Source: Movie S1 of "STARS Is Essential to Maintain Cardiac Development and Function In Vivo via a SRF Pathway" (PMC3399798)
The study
The authors examine the role of STARS, an actin-binding protein of the sarcomere, in the zebrafish heart. They inject embryos at the 1-cell stage with an antisense morpholino against the translation start site of zebrafish STARS, with a control morpholino carrying five mismatches, or with morpholino plus mRNA for the transcription factor SRF, and measure heart size and function by high-speed video microscopy.

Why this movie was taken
It is the control recording, to be compared with embryos given the STARS morpholino. It shows a living embryo injected with the five-mismatch control morpholino, with the ventricle of the heart as the subject. Single panel, greyscale transmitted light, with no fluorescent marker visible or mentioned for this movie. There are 203 frames of 512 by 480 pixels. No clock, scale bar or labels are visible in the frames supplied; frame rate, scale and exact age are not given (other embryos in the study were scored at about 48-56 hours after fertilization).

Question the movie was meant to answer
How does the ventricle move and change in size over time in an embryo given the control morpholino?

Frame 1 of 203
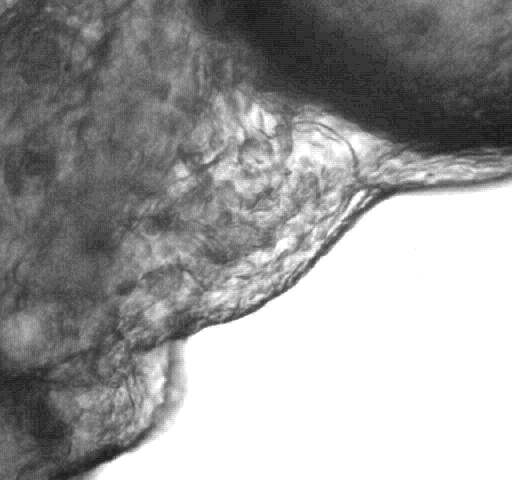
The embryonic zebrafish heart is a two-chambered pump tucked between the head and the yolk. At about two days, the stage scored elsewhere in this study, an atrium fills a ventricle, which ejects blood into the outflow tract. The ventricular wall is known to be a thin layer of cardiomyocytes around an endocardial lining. Calcium released in each cell lets myosin pull on sarcomeric actin, so the chamber shortens and empties, then relaxes and refills through the atrioventricular canal. STARS binds that actin and, in other work, promotes Rho-dependent actin assembly, which frees MRTF cofactors to activate SRF target genes. The five-mismatch morpholino should leave STARS translation largely intact, so this embryo sets the baseline for chamber size and wall motion.

Here the heart region occupies the translucent wedge between the dark, light-blocking yolk and the thin ventral body wall. The rounded, textured tissue within it is probably the ventricle, seen through overlying cells. The fine arc nearest the yolk is probably a chamber wall or the pericardial lining, with clear fluid beside it. The pericardial space looks narrow, without obvious swelling from oedema. One still cannot show whether the ventricle is filling or ejecting; that needs its wall to move.

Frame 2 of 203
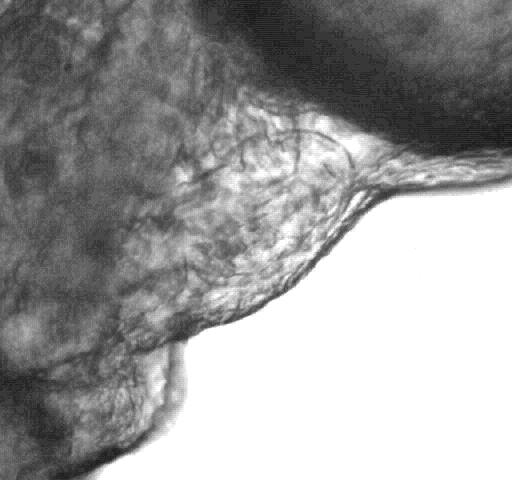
The heart is beating: its walls and contents have rearranged, while the yolk edge and ventral body wall stay in place. The movement therefore comes from the heart's own muscle, not from embryo drift. The change is as large as five or six ordinary frame intervals, so frame 1 is probably out of sequence and this pair gives no contraction speed. The thin arc facing the yolk lies slightly further in, widening the clear fluid gap, and its contour can now be followed farther toward the head. This favours a myocardial chamber wall over the pericardial lining, though a moving heart could also drag the lining.

Deeper in, the rounded outline and much of the dense texture are replaced by paler tissue crossed by fine folds. Probably blood shifted as the walls changed shape, though wall tissue moving through the focal plane would look similar. The inward position of the arc fits shortening cardiomyocytes, but a neighbouring chamber pulling on it could do the same. Which chamber the arc bounds, and whether the ventricle is in systole, remain open until the movement reverses.

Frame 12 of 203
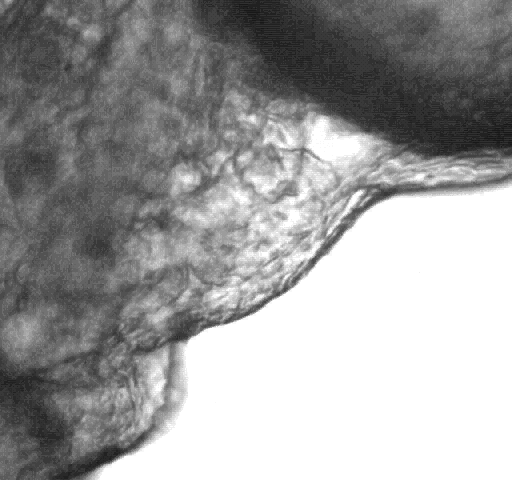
The chamber facing the yolk goes on shrinking, probably in systole. Its arc-shaped wall draws away from the yolk in one steady direction with no rebound, and its rounded end pulls back from the corner where the yolk meets the body wall. Pericardial fluid probably fills the space left behind, because the clear gap widens while the yolk and body wall hold still. This sustained inward travel strengthens the case for a heart wall over a passive lining.

As the arc falls it loses its smooth curve and kinks, while a scalloped inner contour sharpens and moves deeper. This is probably endocardium and thin myocardium folding as cardiomyocytes shorten around a smaller lumen, although part of the atrioventricular canal coming into focus could look alike. Dark material deeper in fades and returns from frame to frame, as moving blood cells would. Position beside the yolk also allows the atrium, so I cannot yet call this ventricular ejection; the ventricle might be filling meanwhile.

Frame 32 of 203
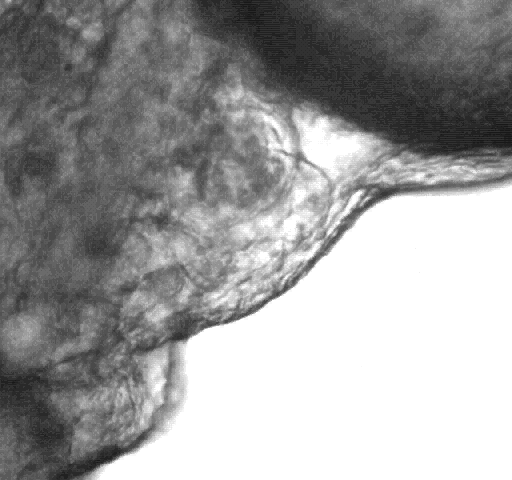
The heart is still contracting for much of this interval, then turns quickly to filling. The outer arc goes on retreating from the yolk, covering about the last third of its travel by frame 24, and is nearly still around frames 25–28, as a heart wall would be when its cardiomyocytes stop shortening. Beside the yolk, the folded inner tissue darkens slowly meanwhile, probably as venous blood collects in the atrium.

From about frame 28 the tissue nearest the yolk turns paler as dark material, probably blood cells, streams away from the yolk. By frame 32 the folds have given way to a larger, rounded, dark-filled profile edged by smooth concentric layers. One end pales while the other fills, so much of this sudden expansion is probably atrial muscle contracting from its inflow end and driving blood toward the atrioventricular canal; a rush of venous blood, or a chamber swinging into focus, could add to it. In other work at 52 hours, activation starts at the inflow, in the sinus venosus (PMC5747520).

The arc regains about a sixth of its travel between frames 29 and 32. The chamber it bounds is probably already being stretched, which suits a receiving ventricle, though the swelling atrium could also push it.

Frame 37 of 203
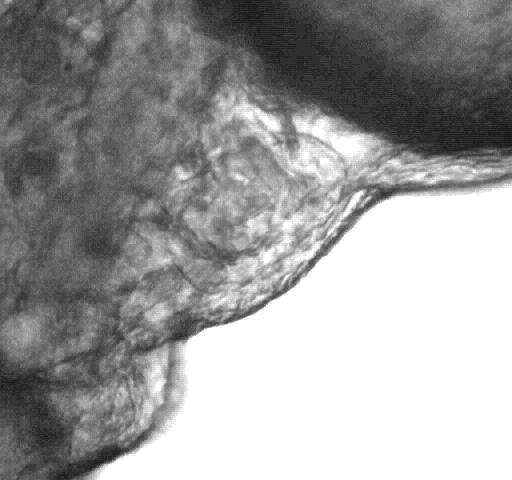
The heart appears to be passing blood from one chamber to the next. The round chamber beside the yolk briefly holds its dark-filled profile, then empties: its contents pale from the yolk side onward, and its smooth, layered edge collapses into a folded, slanting border. Meanwhile the outer arc swells toward the corner where yolk meets body wall, covering about half its full travel in five frames and narrowing the pericardial gap. On the opposite, ventral side the tissue darkens abruptly and a dark curved wall sharpens around a broad, mottled profile.

One chamber emptying as its neighbour expands is what atrial systole should produce, with atrial cardiomyocytes shortening and driving blood through the atrioventricular canal into a relaxed ventricle. This supports the round chamber as atrium and the outer arc as probably ventricular wall. The arc's earlier retreat would then be ventricular ejection. A ventricle emptying into the outflow tract remains possible, since overlapping chambers hide the canal.

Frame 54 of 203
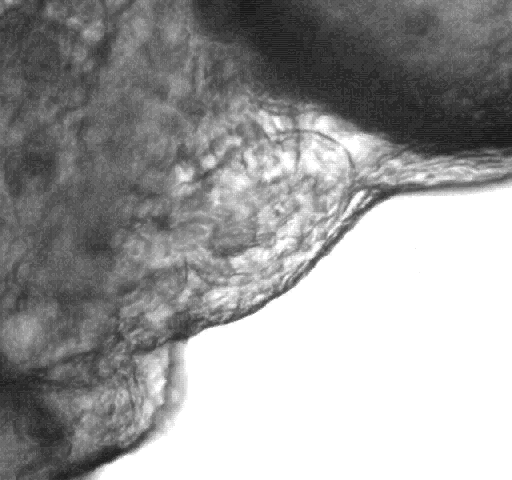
The ventricle finishes filling, rests, and then begins to contract. Its outer arc completes its main advance by about frame 41, and at about frames 42–45 the mottled texture of the ventral mass stands still, as blood cells would in a full chamber that is neither filling nor ejecting. From about frame 46 the ventral contents and their dark curved wall start to shift. By frame 54 that wall has broken up and the contents have blurred and shrunk to a small dark patch. Cardiomyocytes shortening in turn, as a calcium wave spreads cell to cell, would explain this; a wall swinging out of focus could add to it.

The outer arc does not follow at once. It bulges slightly farther toward the yolk, by less than a tenth of its travel, peaks at about frame 49, then retreats from about frame 50 and is about a sixth of the way in by frame 54. Probably the ventral region shortens first and pushes blood against wall that is still relaxed, so the arc may be a slightly later part of the same ventricle; the relaxing atrium beside it could also shift it. By frame 54 the arc is back where it stood in frame 2, so a second beat has begun, about 52 frames after the first.

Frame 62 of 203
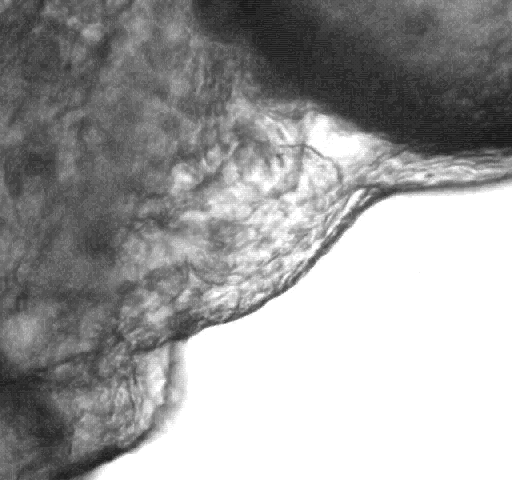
The ventricle carries on through systole, with both its ventral contents and its outer wall drawing in. The arc, already moving since about frame 50, retreats from the yolk and from the body-wall corner at a nearly constant rate, and by frame 62 has covered rather more than half its excursion. The dark ventral patch shrinks and pales over the same frames, its mottling changing from frame to frame as moving blood would, though a trace is still visible at frame 62. As the arc retreats it flattens and kinks, the scalloped inner contour sharpens, and pericardial fluid probably fills the widening clear gap.

This repeats the sequence seen in frames 2–12, so the period is about 52 frames. The arc swelled when the round chamber emptied and now shrinks together with the mottled contents, so ventricular wall remains its likelier identity. In other work at 48 hours, activation spreads across the ventricle from the atrioventricular canal to the outflow tract (PMC2430899), which could make one part of the wall start a few frames after another. However, ventricular shortening could also pull an adjoining atrial wall inward, and these overlapping layers cannot exclude that.

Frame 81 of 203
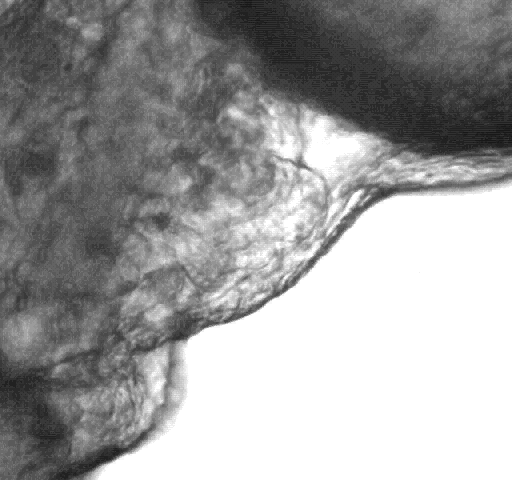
The ventricle probably completes systole while the atrium is already filling. The outer arc keeps retreating from the yolk, more slowly after about frame 67, and reaches its innermost position at about frames 78–79. The mottled, probably blood-filled contents on the ventral side fade until about frame 67 and do not return. This fits cardiomyocytes finishing their shortening, with no blood yet arriving to stretch the wall again.

As the arc withdraws, it bends to a sharp point where a thin strand runs to it from the yolk side. I had put this kink down to wall folding alone, but a tether is now likelier, perhaps pericardial lining or a neighbouring chamber's wall seen edge-on.

Beside the yolk, the tissue darkens gradually through the whole interval, and from about frame 71 a small rounded profile gives way to a larger, darker, mottled mass. Venous blood is probably entering the relaxed atrium while the ventricle is still shortening, perhaps helped by the withdrawing ventricular wall, though wall shifting through focus could look similar. The abrupt rounded expansion of the previous beat has not yet occurred.

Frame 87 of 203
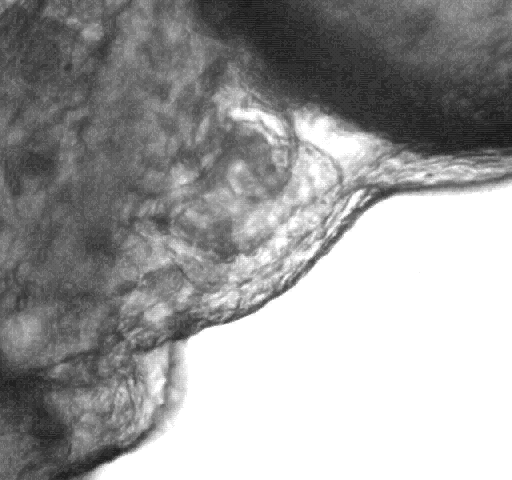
Atrial contraction probably begins at the inflow end and starts to load the relaxed ventricle. From about frame 81 the tissue nearest the yolk pales as dark contents, presumably blood cells, move rapidly away from it. By frames 84–85 these contents fill a rounded chamber with a smooth, layered edge, as they did around frame 32, 52 frames earlier. The bright band between contents and outer wall may be cardiac jelly, the hyaluronan-containing matrix known between endocardium and myocardium at about this age (PMC11266798), though a clear gap between overlapping walls would look similar.

The outer arc starts back toward the body-wall corner at about frame 82 and has regained half its travel by frame 87. The ventral side darkens from about frame 84, and by frame 87 shows a dark mottled patch with a curved border. The arc's advance while the round chamber is still becoming rounder fits early atrial systole, with blood stretching the ventricle, although active relaxation of the ventricle could contribute and the canal itself is hidden.

The strand I called a tether joins the round chamber's expanding outline, so it is more likely atrial wall crossing the arc in projection.

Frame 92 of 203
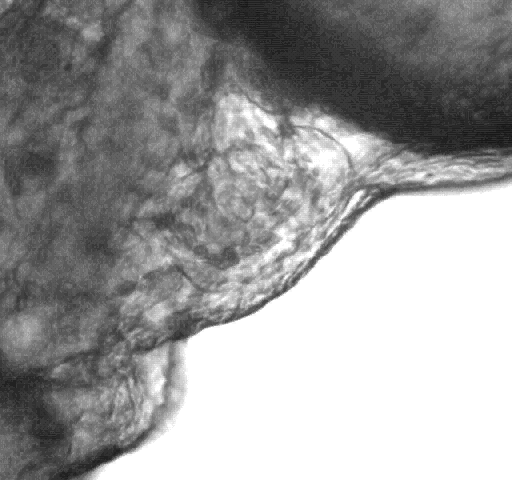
The atrium probably completes its contraction, emptying in five or six frames and driving its blood into the relaxed ventricle. Its dark contents pale from the yolk side onward and are nearly gone by frame 91, while the chamber's smooth, layered edge collapses into a slanting fold and a short, dark stalk. Shortening atrial muscle seen edge-on probably makes that stalk, though a fold at the edge of the canal could look the same.

The ventricle fills as the atrium empties: mottled contents spread from the ventral patch into a broad, rounded mass, and the outer arc advances smoothly toward the body-wall corner, completing most of its travel and slowing by frame 92. Small dark bodies, probably blood cells, appear between this mass and the arc from about frame 89. If they lie in the same plane, the arc encloses lumen, which strengthens its reading as ventricular wall over pericardial lining. The sequence matches frames 35–40, so filling repeats at the 52-frame period.

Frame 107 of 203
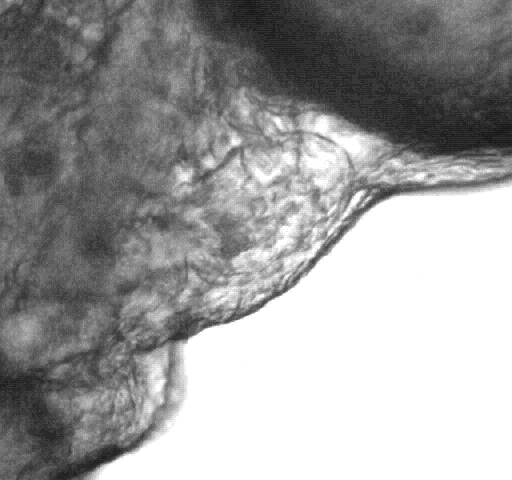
The ventricle holds its blood through a short rest, then starts the third contraction seen here. The mottled mass keeps its size and its texture stands nearly still at about frames 94–97, so blood cells are probably at rest. From about frame 99 the ventral contents begin to shift; by frame 102 their dark rim is breaking up, and by frames 105–107 they have drawn into a shrinking dark patch, as expected if cardiomyocytes are shortening and ejecting blood. Frames 47–55 showed the same stage, so the 52-frame rhythm holds.

The outer arc again bulges slightly as the ventral side starts to move, peaking at about frames 100–101, then retreats from about frame 102 and has lost a fifth of its travel by frame 107. The few frames' difference suggests that the ventral region shortens first. By frame 105 the arc runs almost unbroken into the slanting border over the mottled contents, which supports one continuous ventricular wall, although overlapping layers could line up by chance.

The dark stalk thins to a strand after frame 99 as textured tissue enters the pale space beside the yolk. The atrium is probably relaxing as the ventricle contracts, though ventricular shortening could also be dragging its wall.

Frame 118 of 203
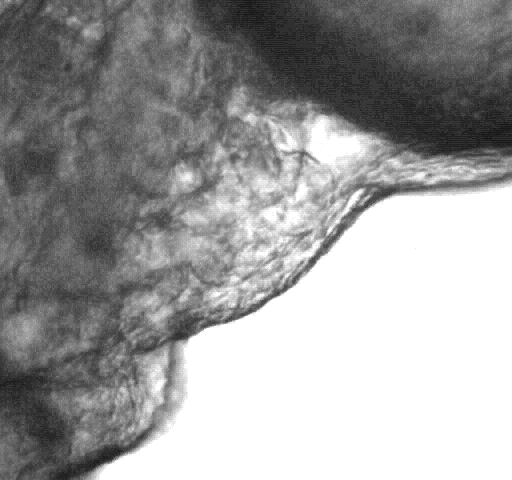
The ventricle probably carries its third contraction through most of ejection while the atrium refills. The dark ventral patch, presumably blood, breaks up and is almost gone by frame 116. The slanting border over it fragments too, so wall and contents are lost together as the cardiomyocytes shorten. The outer arc retreats steadily throughout, from about a fifth to nearly three quarters of its full travel, and by frame 118 only a short, peaked segment is clear beside a wider fluid gap. The even rate suggests that, once started, the wall under the arc shortens along with the ventral region.

From about frame 111 a dark, mottled mass gathers beside the yolk and enlarges while the arc is still retreating. Venous blood entering a relaxed atrium would explain it, perhaps helped by the shrinking ventricle tugging that chamber open, though wall shifting into focus could look similar. The same overlap of atrial filling with ventricular shortening was seen before frame 81.

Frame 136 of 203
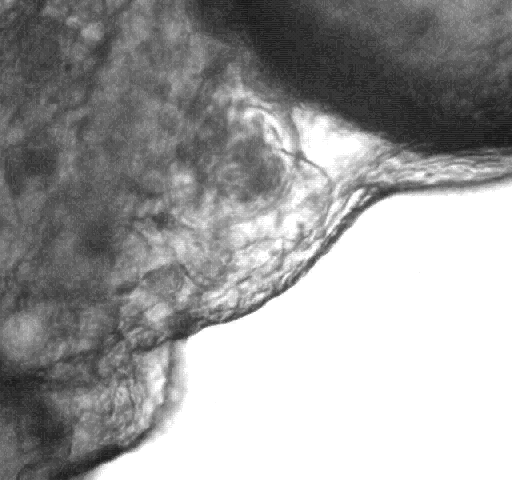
The ventricle probably finishes its third contraction while the atrium keeps filling, and atrial contraction then begins. The outer arc goes on sinking, ever more slowly, and is nearly still only at about frames 128–132, as ventricular muscle would be when shortening ends. Its kinked contour can be followed as a curve toward the body wall. Beside the yolk the dark mass persists and deepens a little, so venous blood is probably still collecting in the atrium.

From about frame 131 the tissue nearest the yolk pales as dark flecks stream away from it, and by frame 136 they fill a rounded chamber with a layered edge. Blood displaced within the atrium by a contraction starting at its inflow end would explain this, though late venous filling could add to it. Its outer edge again meets the strand crossing the arc, supporting the strand's reading as atrial wall.

The arc turns back at about frame 133 and regains about a fifth of its travel by frame 136, although the ventral side is still pale. The ventricle is therefore probably relaxing or beginning to fill before blood reaches its ventral part. The same stage near frames 32 and 84 keeps the beat at 52 frames.

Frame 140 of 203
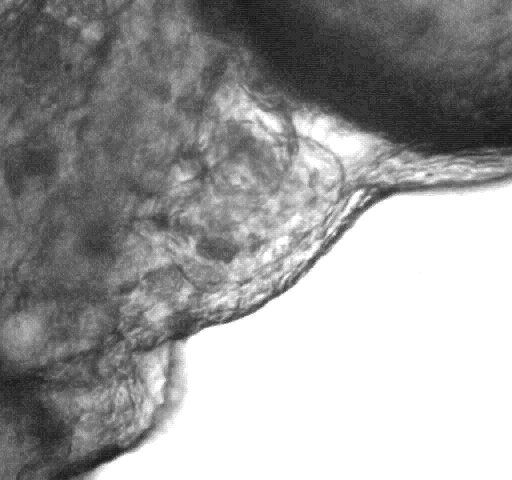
The atrium, rounded and full near the canal at about frame 137, probably goes on contracting and passes blood to the relaxed ventricle. Its smooth outer wall stretches to where the strand meets the outer arc, again joining the strand to the atrial outline. From frame 138 the dark contents, presumably blood cells, thin out beside the yolk, while a dark patch appears on the ventral side and becomes compact by frame 140. Blood lost from one chamber and gained by its neighbour fits atrial systole, although the atrial outer wall has hardly moved in yet, so cells shifting through focus may contribute.

The ventricular wall yields as this blood arrives: the outer arc, already moving before frame 136, loses its kink, rounds up and advances toward the body-wall corner, regaining more than two fifths of its travel in four frames. Small dark bodies, probably blood cells, again appear inside it, supporting its reading as ventricular wall. The arc passes the midpoint of its return at frame 139, 52 frames after the last time, so the rhythm is steady.

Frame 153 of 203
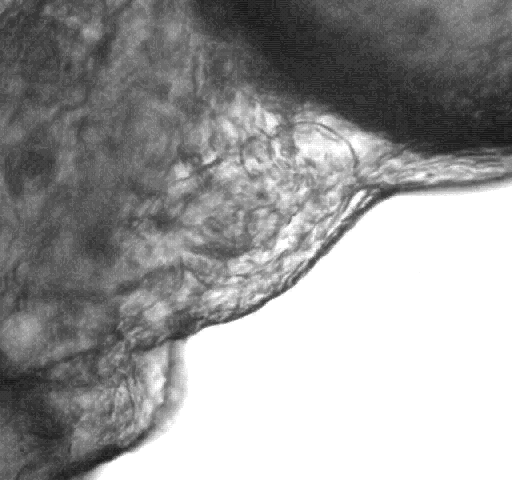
The atrium probably finishes emptying, the ventricle rests full, and then a fourth contraction begins. The dark atrial contents fade and break up between frames 140 and 144, leaving pale space beside the yolk and a compact dark stalk, probably shortened atrial muscle. The ventricle takes up this blood: mottled contents spread through the ventral mass, and the outer arc rounds up toward the body-wall corner until about frame 145.

The ventricular contents then stand almost still to about frame 148, while the inner border sharpens into scallops. These may be bulging wall cells or folds near the atrioventricular canal. From about frame 150 the ventral contents start to shift, and by frame 153 the inner border breaks up and the dark ventral rim pales and flattens, as early contraction should look, although wall leaving focus could contribute. The arc meanwhile bulges a little farther, reaching its outermost point at about frames 152–153. This third occurrence of the bulge suggests that blood moves from ventral wall that shortens first toward wall that is still relaxed. The arc last peaked at frames 100–101, which keeps the period at 52 frames.

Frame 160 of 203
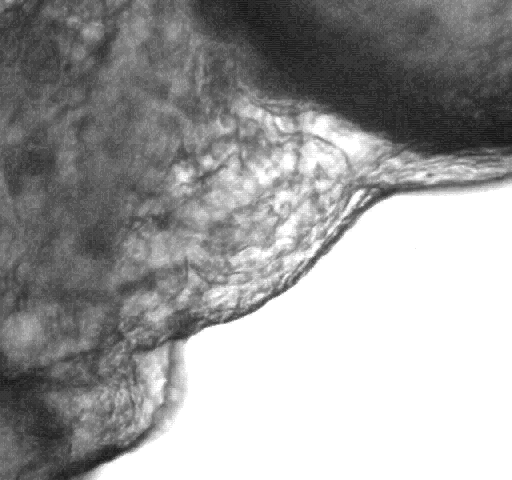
The ventricle is probably moving through the early part of its fourth ejection, with the outer wall joining in shortly after the ventral side. The scalloped inner border breaks up between frames 153 and 157. The dark ventral contents, presumably blood, begin to pale at about frame 155, keep a curved rim until about frame 158, then draw into a smaller patch by frame 160.

The outer arc turns inward at about frame 154, only a few frames after the ventral side first moved, and by frame 160 has retreated about a quarter of its travel while flattening, which widens the fluid gap. The delay is thus short, and both regions shorten together for most of this interval. Mottled texture meanwhile spreads into the pale space inside the arc, perhaps because the shortening wall thickens and folds inward, or displaced blood cells pass through focus.

The atrial stalk thins to a strand crossing the arc, and fine layers appear beside the yolk. Atrial muscle is probably relaxing, though ventricular pull could also stretch it.

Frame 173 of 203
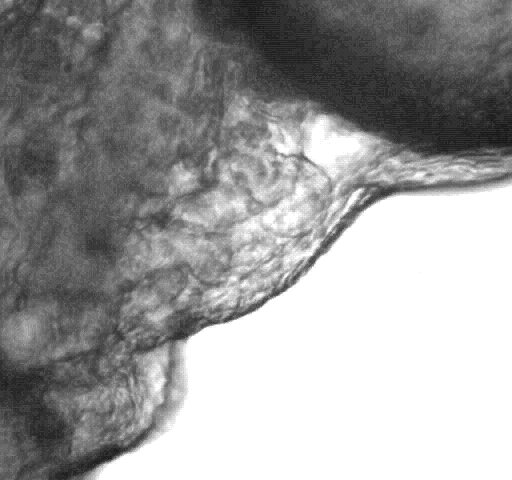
The ventricle probably completes most of its fourth ejection. The last dark ventral contents, presumably blood, pale into mottled tissue by about frame 167. The outer arc retreats at a nearly even rate, from about a quarter to well over four fifths of its travel, slowing only after about frame 171; its rounded end leaves the body-wall corner and its part nearer the yolk bends into a sharp peak where the strand crosses. Pericardial fluid probably fills the widening gap. The same positions were passed 52 frames earlier, so this contraction matches the previous one.

Inside the arc, curved, nested bands are clear by frame 169, although some of that sharpening is video compression. These are probably endocardium and inner wall folding as cardiomyocytes shorten around a smaller lumen, though the atrioventricular canal coming into focus could look alike.

Beside the yolk the tissue darkens gradually, and small mottled profiles appear and shift after frame 167. The atrium is probably receiving venous blood while the ventricle shortens, but without the abrupt rounded expansion of earlier beats, wall movement could explain part of this.

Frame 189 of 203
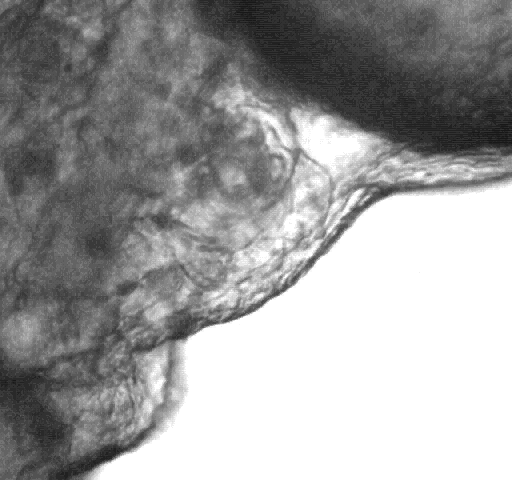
The ventricle probably finishes its fourth contraction while the atrium fills, and the atrium then begins to contract. The outer arc creeps inward until about frames 182–183, kinked and almost still, as ventricular wall would be as shortening ends. Dark flecks, probably blood cells, collect slowly beside the yolk and within the folded tissue. From about frame 184 they stream away from the yolk, whose neighbouring tissue pales, and by frame 189 they occupy a rounded chamber with a smooth, layered edge. This is probably the atrium, with blood pushed toward the canal by contraction of its inflow end, though late venous filling could add to it. A pale band again separates the contents from the outer wall, consistent with cardiac jelly.

The arc turns back at about frame 185 and regains more than a quarter of its travel by frame 189, so the ventricle is already being stretched while the atrial chamber rounds up; the ventral side is just starting to darken.

The atrial outline now runs from the yolk through the arc's kink and on behind the arc, strengthening the reading of the strand as atrial wall. The nested bands I assigned to ventricle at frame 173 lay where this chamber opened, so they may have been folded atrial endocardium. The same stage at frame 137 keeps the rhythm at 52 frames.

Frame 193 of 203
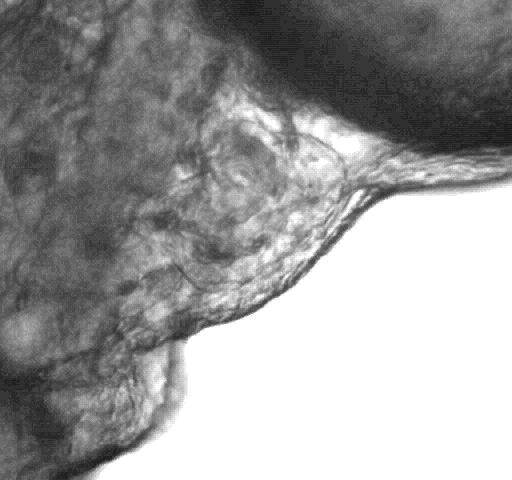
The atrium probably continues its contraction, passing blood into the ventricle. Its smooth outline is widest at about frames 189–190, sweeping from the yolk through the arc's kink and round to the ventral side. From frame 191 the dark contents, presumably blood cells, thin beside the yolk while a ventral patch darkens. By frame 193 the sweeping outline has broken up, leaving a short, thick stalk near the kink, probably shortening atrial muscle.

The ventricle yields at the same time: the outer arc, already on its way out, loses its kink, rounds up and advances toward the body-wall corner, gaining about two fifths of its travel in four frames, with small dark bodies again inside it. The ventral patch first gathers within the curve I assigned to atrium, so it may begin as atrial blood nearing the hidden canal, or the two chambers may simply overlap. The arc passes the midpoint of its return at about frame 191, again 52 frames after the previous beat.

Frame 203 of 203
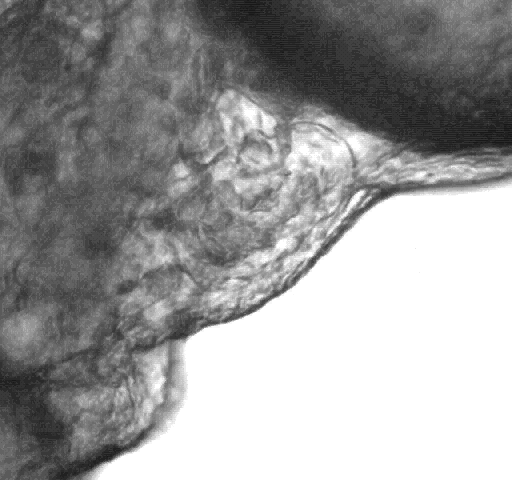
The atrium probably finishes emptying by about frame 197, leaving the ventricle filled and briefly at rest before a fifth contraction that is only beginning when the movie ends. The dark atrial contents fade and break up, leaving pale space beside the yolk, while the stalk, probably shortened atrial muscle, becomes compact. Blood probably stretches the ventricle: mottled contents spread through the ventral mass, and the outer arc advances until about frame 198. The ventral texture then stands almost still at about frames 198–201.

As motion slows, a scalloped border and a small rounded profile sharpen beside the stalk. These may be bulging wall cells or endocardium folded at the atrioventricular canal, though no valve is resolved. In frames 202–203 the ventral contents start to shift and the arc bulges slightly farther out, the same pair of changes that opened the earlier contractions. The ventricle is still large, so ejection itself is not established.

Across the recording the ventricle repeatedly fills within about a dozen frames, rests, contracts over about 28 frames and turns round, at a steady 52 frames per beat. That is the baseline for this control embryo, although overlapping chambers leave wall identities and exact volumes uncertain.

